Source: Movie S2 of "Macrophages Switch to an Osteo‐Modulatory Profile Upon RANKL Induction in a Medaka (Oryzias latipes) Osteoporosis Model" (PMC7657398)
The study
The authors use transgenic medaka fish (Oryzias latipes) as an osteoporosis model, in which a heat-shock promoter switches on RANKL, a signal that drives the formation of bone-resorbing osteoclasts. They film macrophages and osteoclasts in live, anaesthetised fish.

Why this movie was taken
It shows the RANKL-induced condition; a companion movie shows a heat-shocked fish without the RANKL transgene. The embryo (rankl:HSE:cfp/mpeg1:mCherry-F/ctsk:GFP) was heat-shocked at 9 days post fertilization, and confocal imaging began 2 h after heat shock. Red: membrane-targeted mCherry in mpeg1-positive macrophages. Green: GFP under the cathepsin K promoter, an osteoclast marker. The grey background is probably transmitted light (not stated). Single panel. Rectangular boxes mark vertebral bodies (V); slanted boxes, one labelled na, appear to mark neural arches. AGM: aorta-gonad-mesonephros, in the lower part. The printed clock (h:mm:ss) runs from 0:00:00 to 18:26:07 over 150 frames, about 7.4 min apart if evenly spaced. Scale bar 50 µm.

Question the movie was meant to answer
Where are the macrophages after RANKL induction, how do they behave, and does their distribution change over time?

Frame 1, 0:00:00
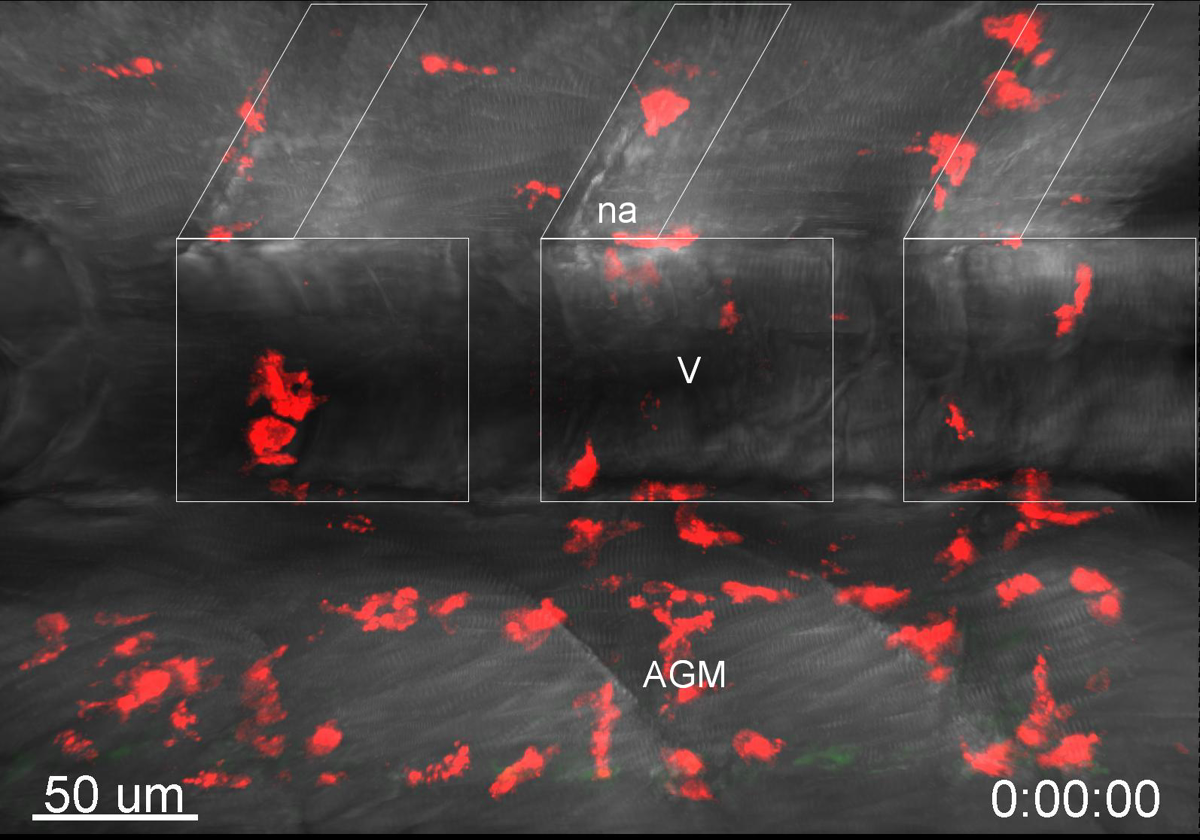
The system is the trunk of a young medaka, where resident macrophages share tissue with a newly forming spine. Vertebral bodies develop as bony rings around the notochord, with neural arches rising dorsally; striated muscle flanks them, and the AGM, a blood-forming region, lies ventrally. Macrophages normally patrol, clear debris and respond to local signals. From other work, RANKL binds RANK on cells of the monocyte/macrophage lineage and drives them to become osteoclasts, which secrete cathepsin K to digest bone matrix. The heat shock supplies RANKL, so the experiment asks whether macrophages gather at bone and whether any switch on the cathepsin K reporter.

Two hours after heat shock, macrophages are already widespread but uneven. They are most numerous in and around the AGM, while fewer occupy the vertebral bodies and arches, including a conspicuous pair on one vertebral body. Many are elongated or branched, as expected of crawling or probing cells, though one frame cannot show movement; others are compact. Cathepsin K reporter signal is faint: a thin streak along one neural arch, beside and partly under macrophages, a spot at that arch's base, and ventral patches. Uninduced larvae lack reporter-positive osteoclasts in the trunk two days later, but pigment cells autofluoresce in this channel [PMC4770141]. The streak is therefore not evidence of differentiation, since RANKL has had little time to act. This is an early state, not a pre-induction baseline.

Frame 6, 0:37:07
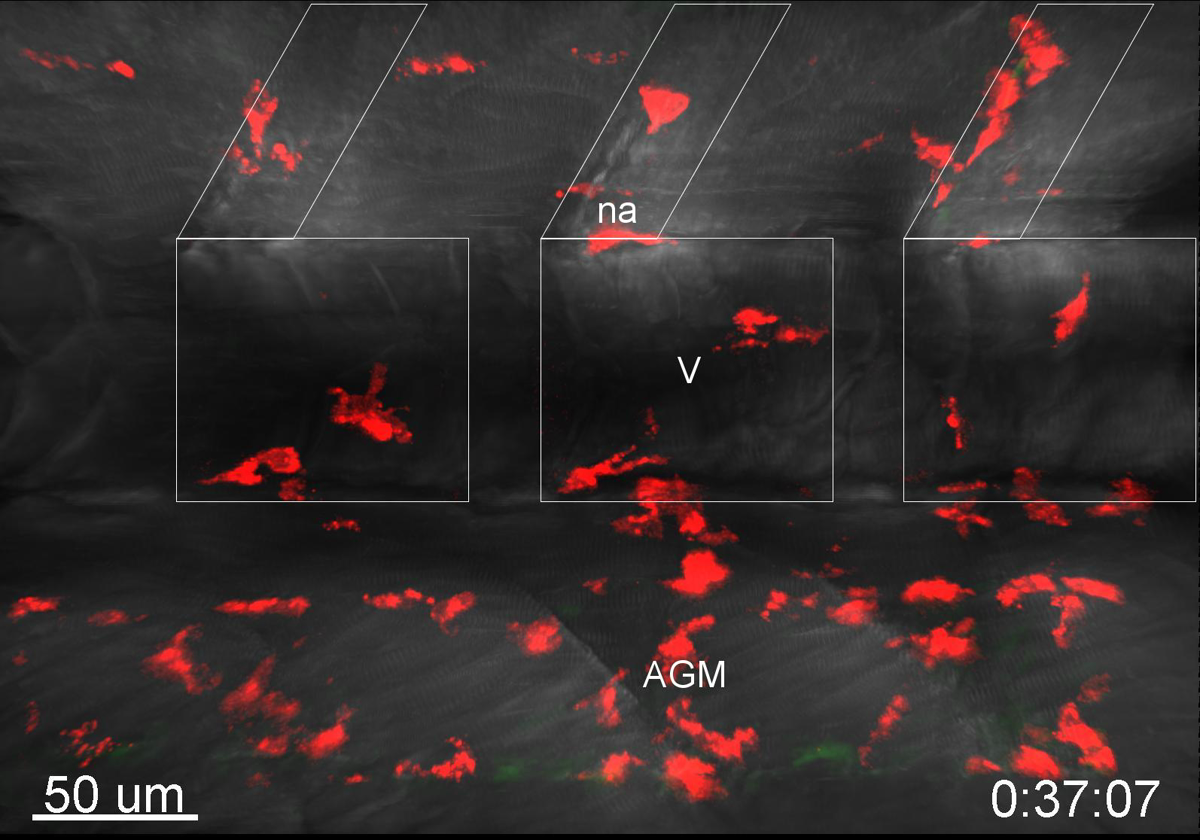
Macrophages are actively crawling and probing, which confirms the motility their shapes suggested, but behaviour differs from cell to cell. The pair on one vertebral body first reshape almost in place, then part in the last quarter hour. One sends out branched processes and ends roughly 25 µm from its start, while its partner stretches toward the ventral edge. On the middle vertebral body, a macrophage enters from the intervertebral region, and another, nearly stationary at first, extends a long process late on. Such protrusions are probably actin-driven surface sampling.

Macrophages at one neural arch rearrange into an elongated chain along its edge, whereas a compact cell on the neighbouring arch barely moves. The AGM population shuffles but stays dense, so one arrival at bone does not yet establish recruitment by RANKL rather than ordinary patrol. The faint cathepsin K reporter streak persists within and beside the arch chain while macrophages shift around it, so it does not belong to the moving cells.

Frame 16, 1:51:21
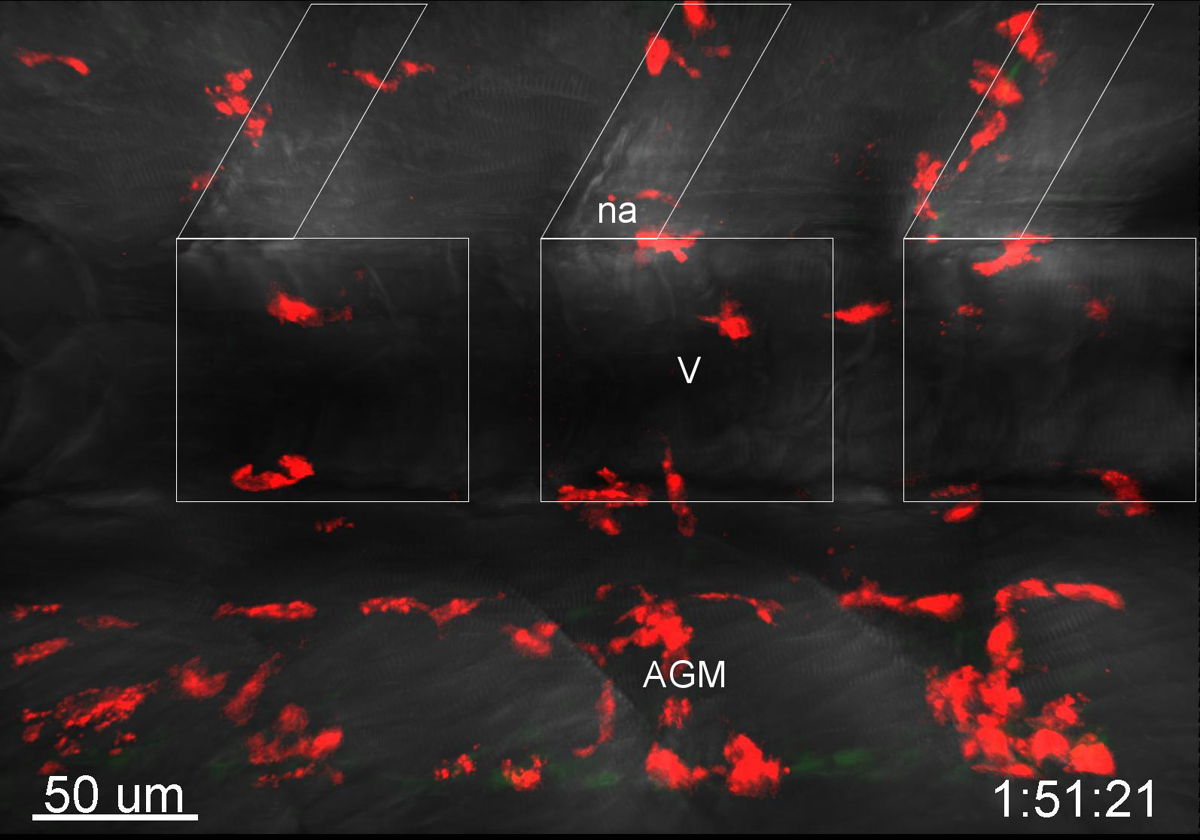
Macrophages are redistributing within the tissue, and the clearest gathering is in the AGM rather than on bone. Ventral to the tail- or headward neighbour of the labelled vertebral body, a loose AGM group builds into a dense cluster, mostly in the last half hour. One macrophage stretches ventrally over roughly an hour and merges with it. A shared local attractant, such as chemokine or dying cells, could explain this convergence; nothing here ties it to RANKL.

Bone-associated macrophages keep exchanging positions without a clear increase in number. The branched cell of the former pair crawls about 40 µm dorsally across its vertebral body, then becomes compact, while its partner stays near the ventral edge. This looks more like surface patrol than stable attachment. The compact arch cell, previously almost still, now moves dorsally, so its immobility was a pause. The neighbouring arch chain separates into distinct cells but remains at the arch. Faint cathepsin K reporter signal persists there without strengthening, so osteoclast differentiation remains unproven.

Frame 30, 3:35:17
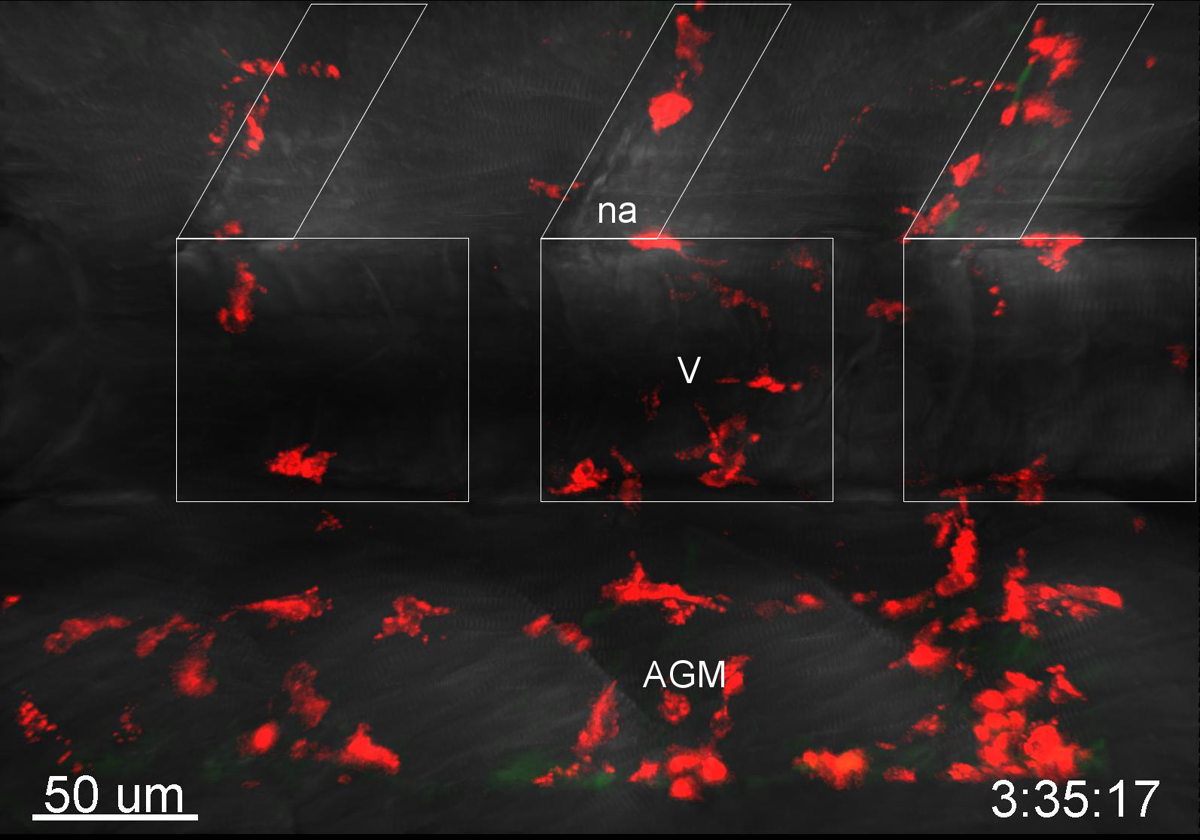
Macrophages are still patrolling, and the first possible route from the AGM to bone appears. At the dense AGM cluster, cells string out and regroup, so the gathering is dynamic. From its dorsal margin, a macrophage sends up a process late in the interval, and by the end an elongated cell nearly reaches the ventral edge of the vertebral body above. This could be the start of recruitment, but the cell has not clearly entered bone.

On the labelled vertebral body, occupancy dips and then recovers, with macrophages spread more widely across its surface, one branching dorsally from the ventral edge. On the neighbouring body with the former pair, the ventral partner makes a roughly 20 µm dorsal excursion, returns, rounds up and spreads again, probably by remodelling its actin and adhesions. Its number stays at two, so vertebral occupancy differs locally. At the arch, macrophages crawl over the faint cathepsin K reporter streak and leave it exposed by the end, no brighter than before. They pass it rather than carry it, so osteoclast conversion remains unsupported.

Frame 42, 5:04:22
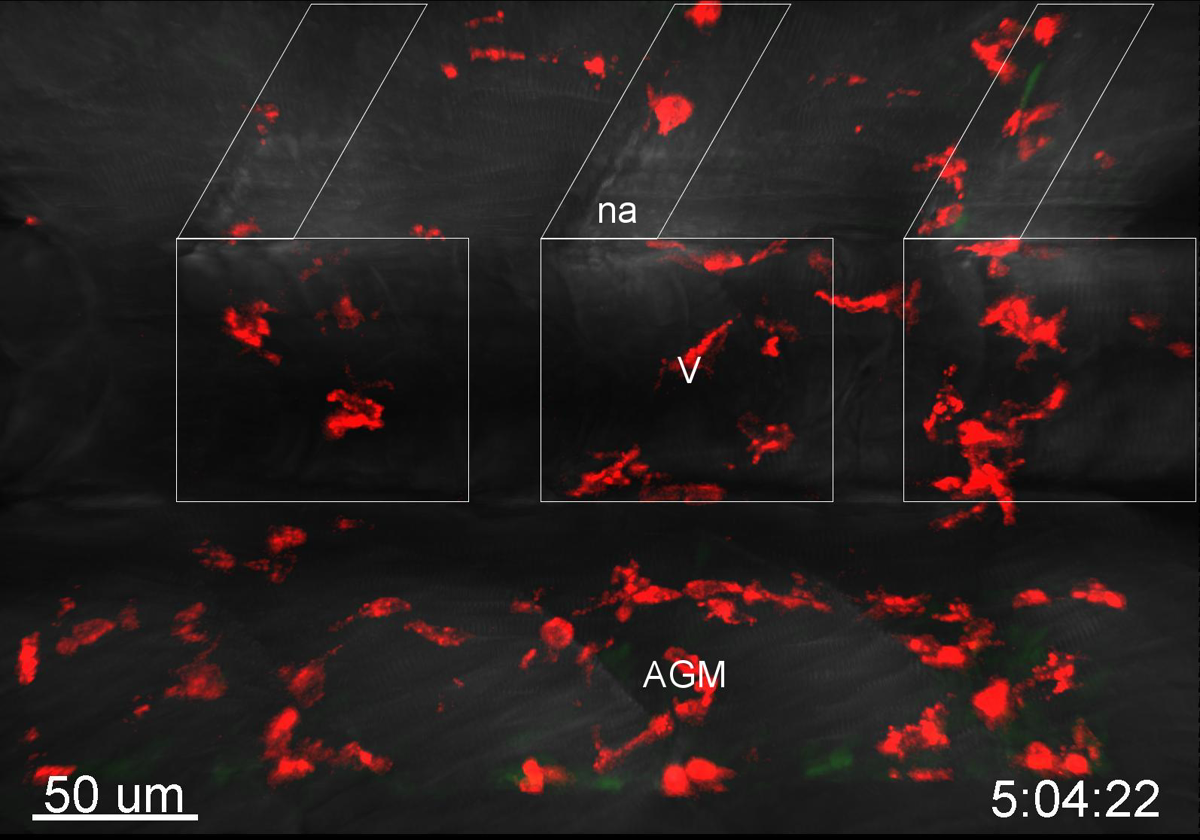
Macrophages now complete the route only suggested earlier: the AGM supplies cells to the vertebral body above its dense cluster. The elongated cell crosses the ventral edge within about 7 minutes, a second follows it as a chain across the gap, and within about 45 minutes both lie on the ventral half. Macrophages stay there, spreading, branching and contacting one another, while others appear farther dorsally, perhaps from the arch or intervertebral tissue. The share of this body covered by macrophages roughly triples, and the AGM cluster below becomes looser, although its cells also scatter within the AGM.

Chemokine guidance from RANKL-stimulated bone could explain this, but so could ordinary patrol, and overlap in the image does not prove contact with bone. The increase is local: the former pair's vertebral body gains little, its two main macrophages meeting and separating, while its neural arch loses cells into adjacent tissue. The thin cathepsin K reporter streak persists at the arch near the newly populated body, but the arriving macrophages show no clear reporter signal, so recruitment is visible here without evident osteoclast differentiation.

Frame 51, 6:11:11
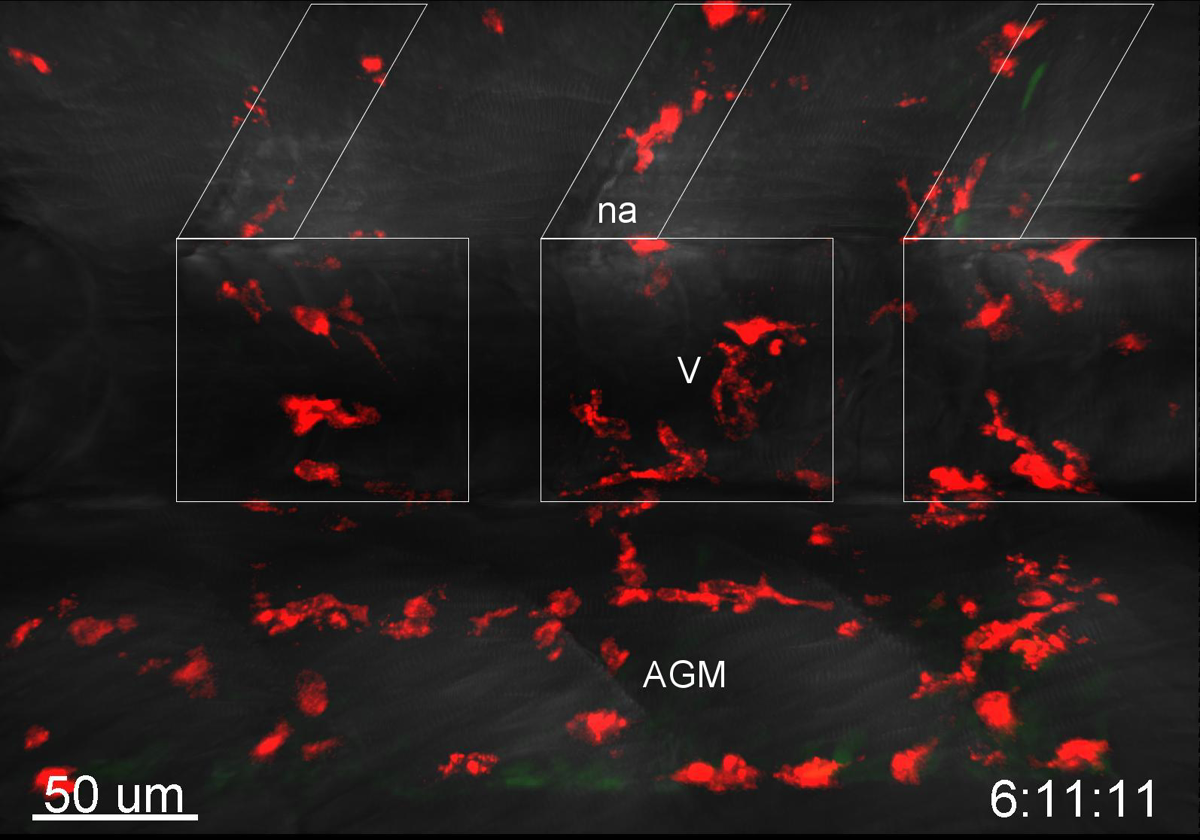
Macrophages keep entering the vertebral column, now by several visible routes, though none clearly settles. A cell between the labelled vertebral body and its newly populated neighbour stretches across the intervertebral region and, within about 45 minutes, moves onto the labelled body. Beneath the former pair's body, a macrophage that had climbed from the AGM waits in the gap, then straddles the ventral edge at about 22 minutes and lies along it 7 minutes later; it soon becomes untraceable. Below the labelled body, AGM macrophages repeatedly send processes dorsally and end as a broken chain almost reaching its ventral edge, so the bridge seen earlier was not unique.

On the newly populated body, macrophages elongate dorsally in parallel, then within minutes pull back into a ventral cluster and spread along that edge. Such rapid reversal fits actin-driven surface exploration better than the stable attachment of a resorbing osteoclast. The former pair's body ends with about four macrophages, probably from arrival as well as separation of touching cells.

At the arch, the thin cathepsin K reporter streak stays put as nearby macrophages leave, so it probably belongs to a stationary cell or is background. Macrophages themselves still show no clear reporter signal.

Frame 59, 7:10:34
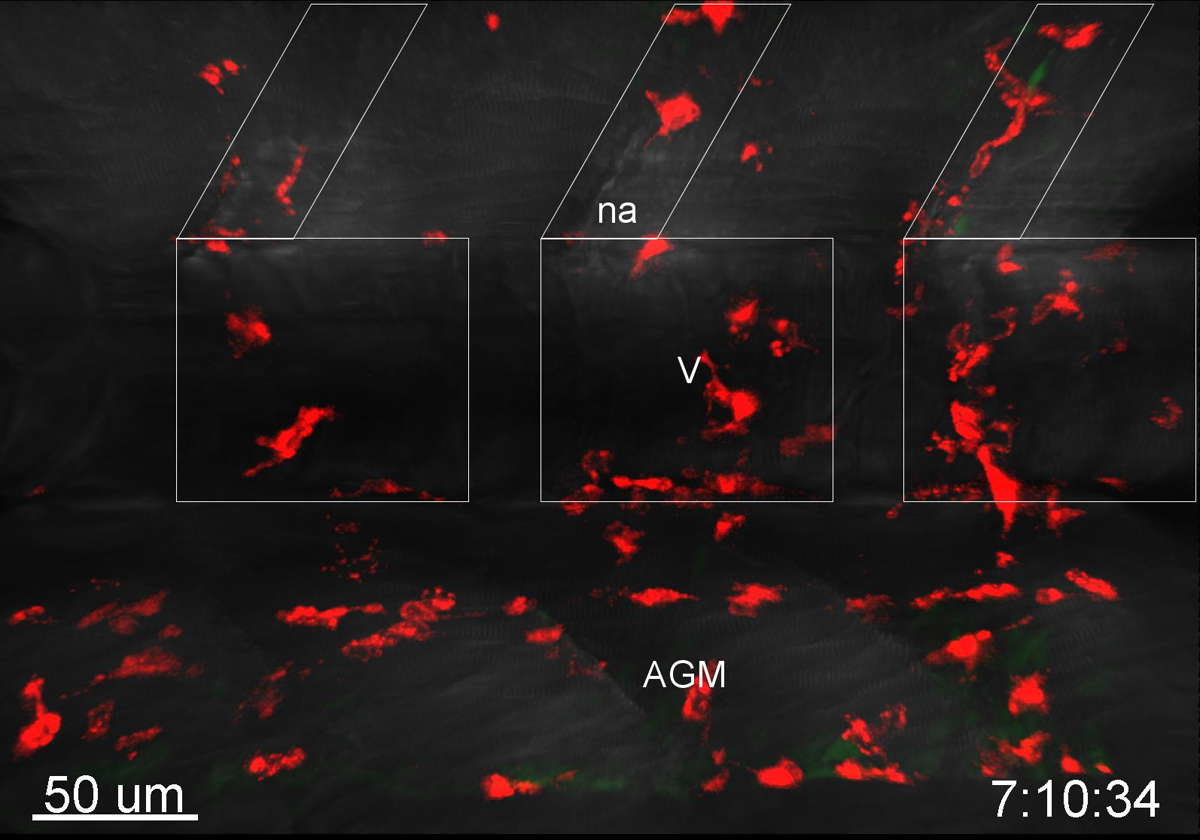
Macrophage traffic between the AGM and the vertebral column now looks two-way, and occupancy of bone remains reversible. On the newly populated vertebral body, the ventral cluster breaks up: its cells move dorsally, then within about 15 minutes two line up end to end, the lower one extending past the ventral edge toward the AGM. Below, the dense AGM group thins and scatters, leaving elongated cells in a row along its dorsal margin, perhaps guided by a vessel or tissue boundary.

Under the labelled body, the broken AGM chain reaches the ventral edge, and by the end macrophages line that edge while others wait just beneath, so this route is probably completed too. The former pair's body falls back to two main macrophages, so its gain was transient.

Macrophages return to the arch and one stretches across the cathepsin K reporter streak, which stays in place and gains only a little signal. That contact could be inspection of a stationary cell; it is not evidence of differentiation.

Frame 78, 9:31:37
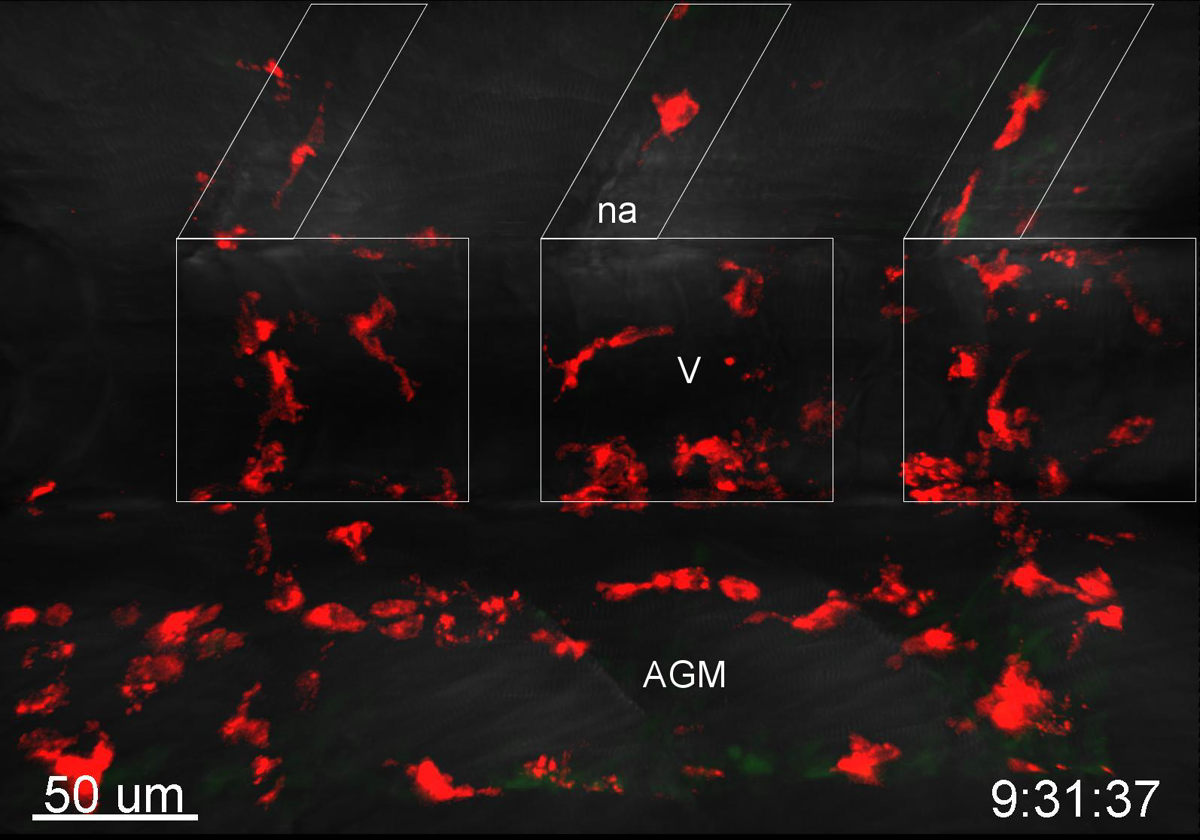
Macrophages now populate the former pair's vertebral body as well, while one returns from the crowded neighbour to the AGM. That cell, which had stretched past the ventral edge, hangs in the gap within about 7 minutes and joins the AGM's dorsal margin within about 15, the first complete departure from bone. On the former pair's body, two main cells remain for the first 45 minutes. More then appear ventrally and dorsally, and by about two hours an elongated macrophage bridges the gap from the AGM below, where a cell had crossed before. The body ends with at least four cells or clusters, several in a dorsoventral chain leading toward the AGM.

On the other bodies, ventral macrophages gather, disperse within about 20 minutes and gather again, probably through changing contacts around a shared cue. Residence differs between cells: one on the labelled body stays in the same region for about two hours while lengthening, and a compact arch macrophage extends and retracts a process almost in place. Such lingering could precede differentiation, but neither shows cathepsin K reporter signal. The stationary arch streak has slowly become about 1.3 times brighter and larger than in the first two hours, while the ventral patches have not, so it may be a real cell raising its reporter. Osteoclast conversion of a macrophage is still unseen.

